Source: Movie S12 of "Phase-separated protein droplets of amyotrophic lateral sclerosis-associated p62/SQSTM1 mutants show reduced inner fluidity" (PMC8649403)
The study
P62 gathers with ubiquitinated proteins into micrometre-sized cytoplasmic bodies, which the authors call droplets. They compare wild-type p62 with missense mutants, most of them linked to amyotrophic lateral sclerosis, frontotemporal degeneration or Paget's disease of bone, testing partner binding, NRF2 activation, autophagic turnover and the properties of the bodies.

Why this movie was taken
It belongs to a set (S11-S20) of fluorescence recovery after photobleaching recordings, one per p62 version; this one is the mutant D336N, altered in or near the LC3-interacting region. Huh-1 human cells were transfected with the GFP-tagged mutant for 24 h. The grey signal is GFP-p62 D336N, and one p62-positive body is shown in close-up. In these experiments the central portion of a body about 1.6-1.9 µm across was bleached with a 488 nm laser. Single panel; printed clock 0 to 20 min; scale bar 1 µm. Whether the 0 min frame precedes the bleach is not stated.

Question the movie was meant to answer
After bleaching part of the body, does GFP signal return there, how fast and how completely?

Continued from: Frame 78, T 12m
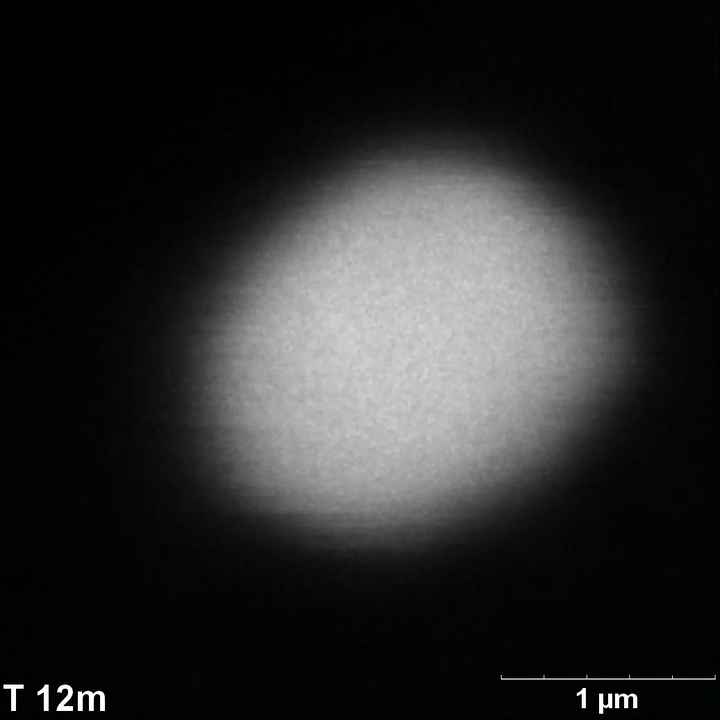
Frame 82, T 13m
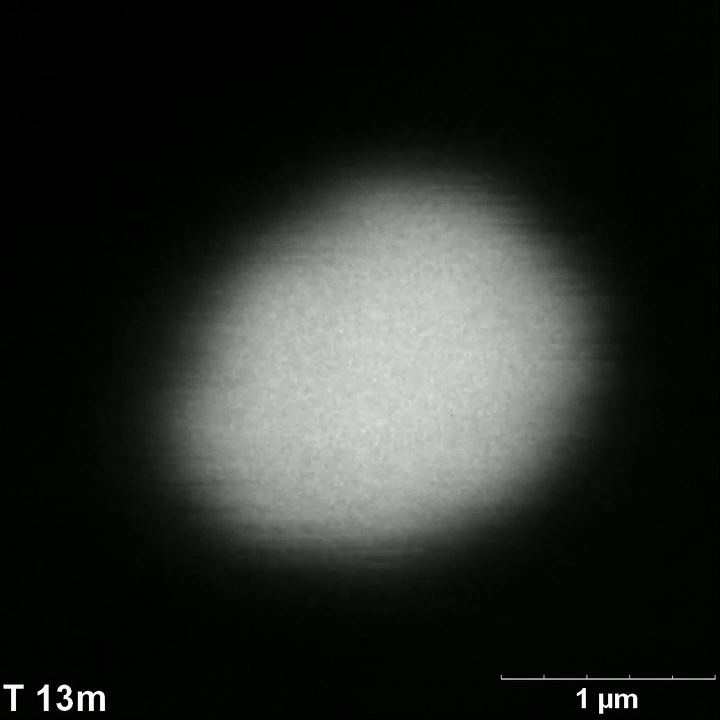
GFP-p62 D336N stays evenly mixed, with no dip or bright rim returning. The interior is slightly brighter again, a change small enough for a tilt or focus shift to produce by itself, but it continues the slow rise seen since about 8 min. Fluorescent p62 is therefore probably still arriving from the cytosol, much more slowly than it mixed inside the body.

The body as a whole is still being pushed or turned. It barely moves at first, then shifts about 0.2 µm roughly along its long axis, and the smooth oval at 12 min does not last. One long flank flattens to a faint indentation while the opposite one, which had been fairly straight, fills out. Opposite flanks have traded curvature like this several times. That fits slight bending of a soft body by its surroundings, or an irregular body rocking about its long axis, better than steady rounding by surface tension. Internal p62 mobility is therefore well supported, but liquid-like flow of the whole body is not.

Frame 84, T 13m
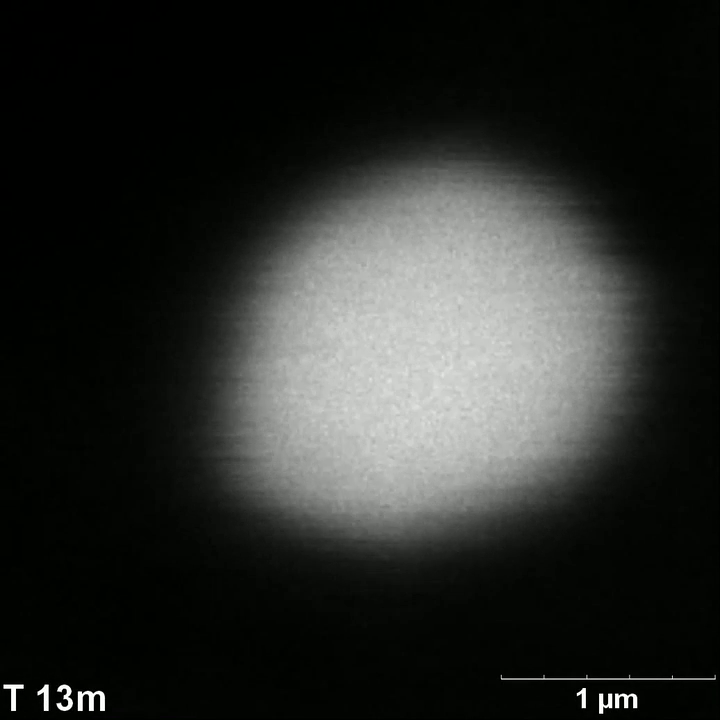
GFP-p62 D336N stays evenly mixed in less than a minute of further recording, with the clock still at 13 min. No bleached zone or bright rim returns and brightness is essentially unchanged, so this short interval adds nothing new about molecular exchange.

The body itself moves another 0.2 µm or so, roughly along its long axis, and its flanks trade curvature once more. The flank that had flattened to a faint indentation fills out into a smooth convex edge, while the opposite one, which had just filled out, straightens and dips slightly near one end. A reversal this quick, in step with the movement, is probably a soft body bending as the cytoplasm pushes it, or an irregular one rocking about its long axis. Surface tension should smooth both flanks together rather than flatten one as the other rounds, so it is unlikely to be the main cause.

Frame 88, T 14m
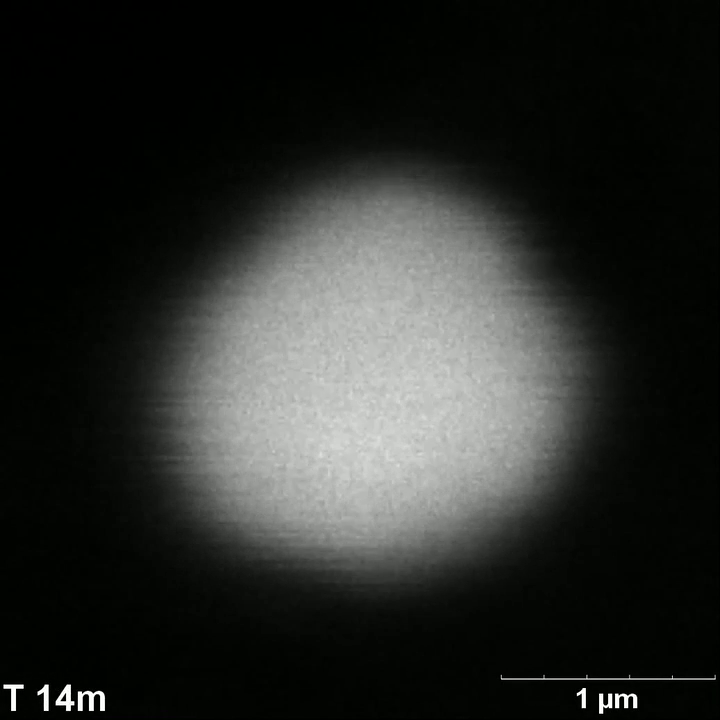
The p62 D336N body is being reshaped or turned as a unit, while its GFP signal shows no return of the bleached zone. It first becomes almost round, losing its long axis, and then tapers toward one end, with both flanks straightening and one dipping slightly. Most of the roughly 0.3 µm shift accompanies this second change. Cytoplasm squeezing a soft body could produce the taper, but so could an irregular body tilting.

The tapered end is slightly dimmer than the broad end. A separated patch of bleached p62 is unlikely after minutes of mixing, so this end is probably thinner or partly outside the optical section, which favours some tilt.

The loss of the long axis weakens my 12 min argument against tumbling, and flattening on both sides no longer fits simple bending with flanks trading curvature. The brief rounding did not last, so surface tension remains untested. The interior gains no brightness here, and any p62 still arriving would be hard to tell from the tilt.

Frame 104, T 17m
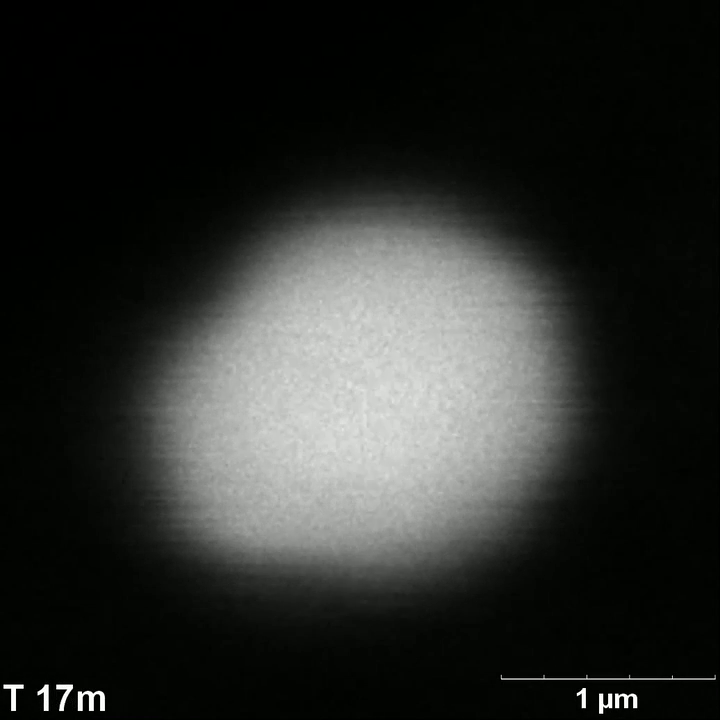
The p62 D336N body loses its tapered end and becomes oval again over about two and a half minutes, while its GFP signal stays evenly mixed. The dip beside the taper is clearest soon after 14 min, fades by 15 min and then fills into a convex edge. The opposite flank, meanwhile, straightens and ends with a faint indentation. Surface tension could help erase the dip, but it would not flatten the other side, so a soft body pressed by the cytoplasm or an irregular one turning remains more likely.

The slightly dim tapered end also disappears as the profile broadens. This fits my reading that it was thin or partly outside the optical section, not a patch of trapped bleached p62.

The interior brightness fluctuates by about 6% as the body changes shape, but it no longer climbs beyond its level at 13-14 min, which is some 18% above that at 6 min and a little over 90% of pre-bleach. Net entry of fluorescent p62 has probably slowed as the body nears balance with the cytosol, or is now offset by imaging bleaching, while exchange inside continues unseen.

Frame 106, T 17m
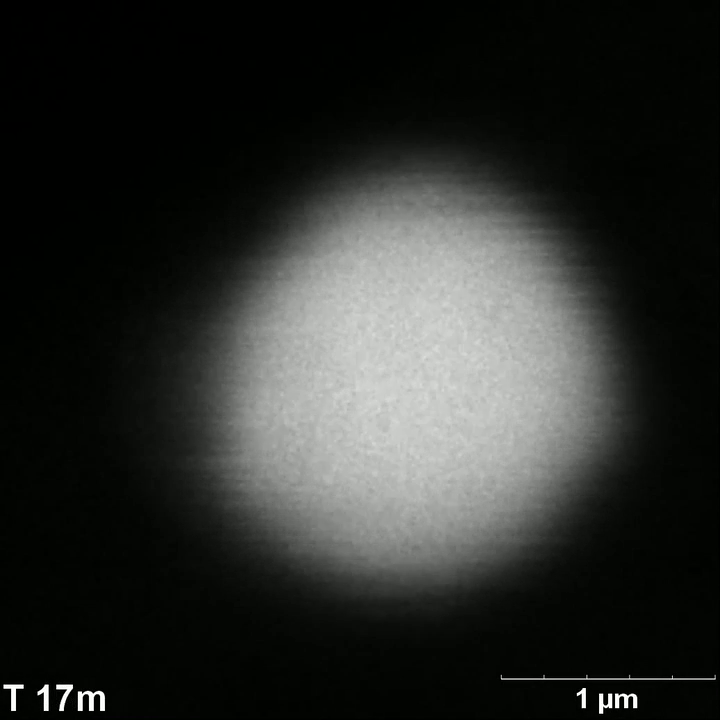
The p62 D336N body loses most of its long axis and becomes nearly round in less than a minute, as it shifts by about 0.25 µm, while its GFP signal stays evenly mixed. The rounding comes mainly from one end drawing in, and the flank that had straightened with a faint indentation becomes gently convex.

Surface tension could round a soft condensate in this way, but the end that drew in now fades more gradually into a faint haze. This suggests that it has partly tilted out of the optical section, so the body is probably being seen closer to end-on. Movement during the scan could also soften that edge. The body was briefly almost round around 14 min and then lost that shape, so only rounding that lasts would favour liquid-like relaxation.

Interior brightness is essentially unchanged and no bleached zone reappears, so the p62 stays mixed at the level it had reached by about 14 min.

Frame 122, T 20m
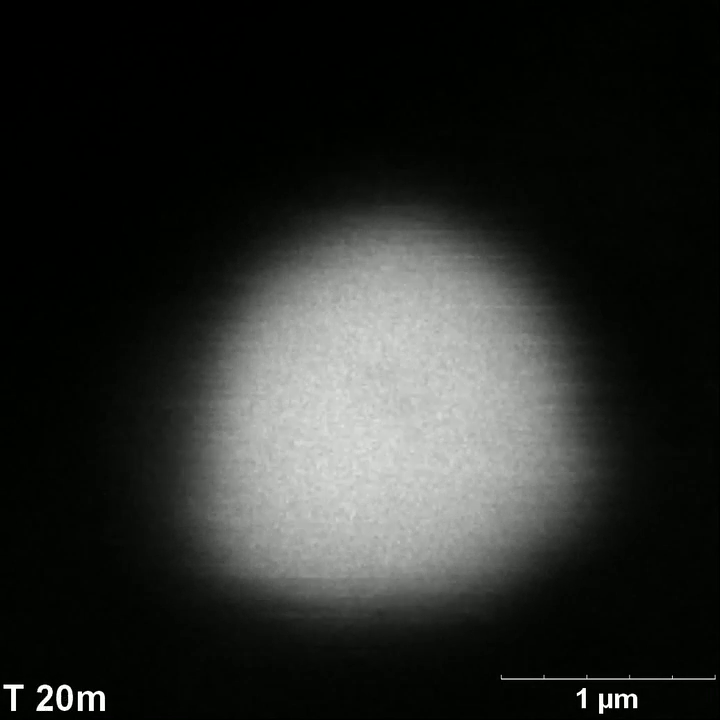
The p62 D336N body does not keep the near-round shape, so the rounding just before was not lasting surface-tension relaxation. Its edges turn angular within about a minute and become smoother around 18 min. A shallow notch then appears on one flank at 19 min, and by 20 min this has filled out, leaving a blunt, rounded triangle with a broad, flattened base. The last change comes with a shift of roughly 0.2 µm. A soft body squeezed by moving cytoplasm, or an irregular one turning, could do this.

GFP-p62 stays evenly mixed to the end. In this body, the bleached interior regained about half the rim's brightness within a minute and matched it by about 6 min. The evenly mixed interior then brightened by a further 18% or so until about 14 min and has stayed level since, a little over 90% of its pre-bleach value. D336N molecules are thus largely mobile, probably through reversible PB1 and ubiquitin contacts, and fluorescent p62 probably also entered slowly from the cytosol. Whether they differ from wild type, or bind LC3 less well, cannot be judged from this recording alone.

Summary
P62 chains through its PB1 domain and, from other work, crosslinks through ubiquitinated cargo to form condensed bodies [PMC8410870]. Here one GFP-p62 D336N body, about 1.8 µm long, was evenly filled before the bleach at 0 min. The laser then left a dark, off-centre interior 0.7-0.8 µm wide, dimmed the rim by about a third and halved the body's summed signal in this plane. Unbleached p62 moved back in: the interior reached about half the rim's brightness by 1 min, about 70% or more at 2 min and about 80% at 3 min, and matched it by 6 min. The dark zone softened and faded without a sharp core, as expected if molecules repeatedly bind and release while diffusing. The summed signal rose to nearly 90% over the same time, so p62 also came from outside this plane or from the cytosol.

The evenly mixed interior then brightened from about 79% of its pre-bleach level at 6 min to a little over 90% by about 14 min, and stayed there until 20 min. Fluorescent p62 therefore probably kept entering from the cytosol, although focus could contribute. Meanwhile the body moved and changed outline repeatedly, without lasting rounding.

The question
GFP signal returns to the bleached interior: half the rim's level takes about a minute, and near-complete evenness 5-6 min. The post-bleach 0 min frame and those at 1-3 min show the refilling, a faint dip lingers just past 4 min, and the frames from 6 min onward show none. Absolute interior brightness ends a little over 90% of pre-bleach.

The movie answers clearly that most D336N molecules are mobile, but only partly how completely they recover, because focus, rim bleaching and display scaling are uncontrolled. In the matching wild-type movie the bleached zone refills somewhat faster, reaching about 90% of its rim by some 3.3 min against 4.7 min here. Its bleached zone was smaller and shallower, so one body of each cannot establish a difference. The authors' later commentary on the full set reports reduced inner fluidity for the mutants, with unchanged influx from the cytoplasm [PMC11864674].

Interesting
First, the body appears to recover in two stages: internal mixing within about 6 min, then slow brightening of the whole body until about 14 min. The second stage could mean that p62 crosses the body's surface slowly. Photobleached wild-type GFP-p62 bodies in the same cell line took about 9 min on average to recover, slow enough for those authors to call them gels [PMC7782522]. I am fairly sure of the brightening, but not of its cause; the display's black level hides any dim cytosolic pool. Bleaching whole D336N bodies, with z-stacks and a second-colour p62 as a focus reference, would test it.

Second, the molecules mix, yet the body never settles into a sphere: dents and flattened sides come and go, leaving a blunt triangle at 20 min. The wild-type body also keeps changing outline, so this need not be a D336N effect. The body could be soft and pushed by cytoskeleton or membranes, or irregular and turning. I am confident of the shape changes only. Fast 3D imaging with actin, microtubule and membrane markers, with and without depolymerising drugs, would separate these.

Third, a small, faint p62 body drifted in and out at the edge of the view between about 3.5 and 5.5 min. It stayed about half a micrometre or more from the bleached body, so this movie cannot say whether such bodies fuse. Longer volumetric tracking over a wider field, catching real contacts, would test it.

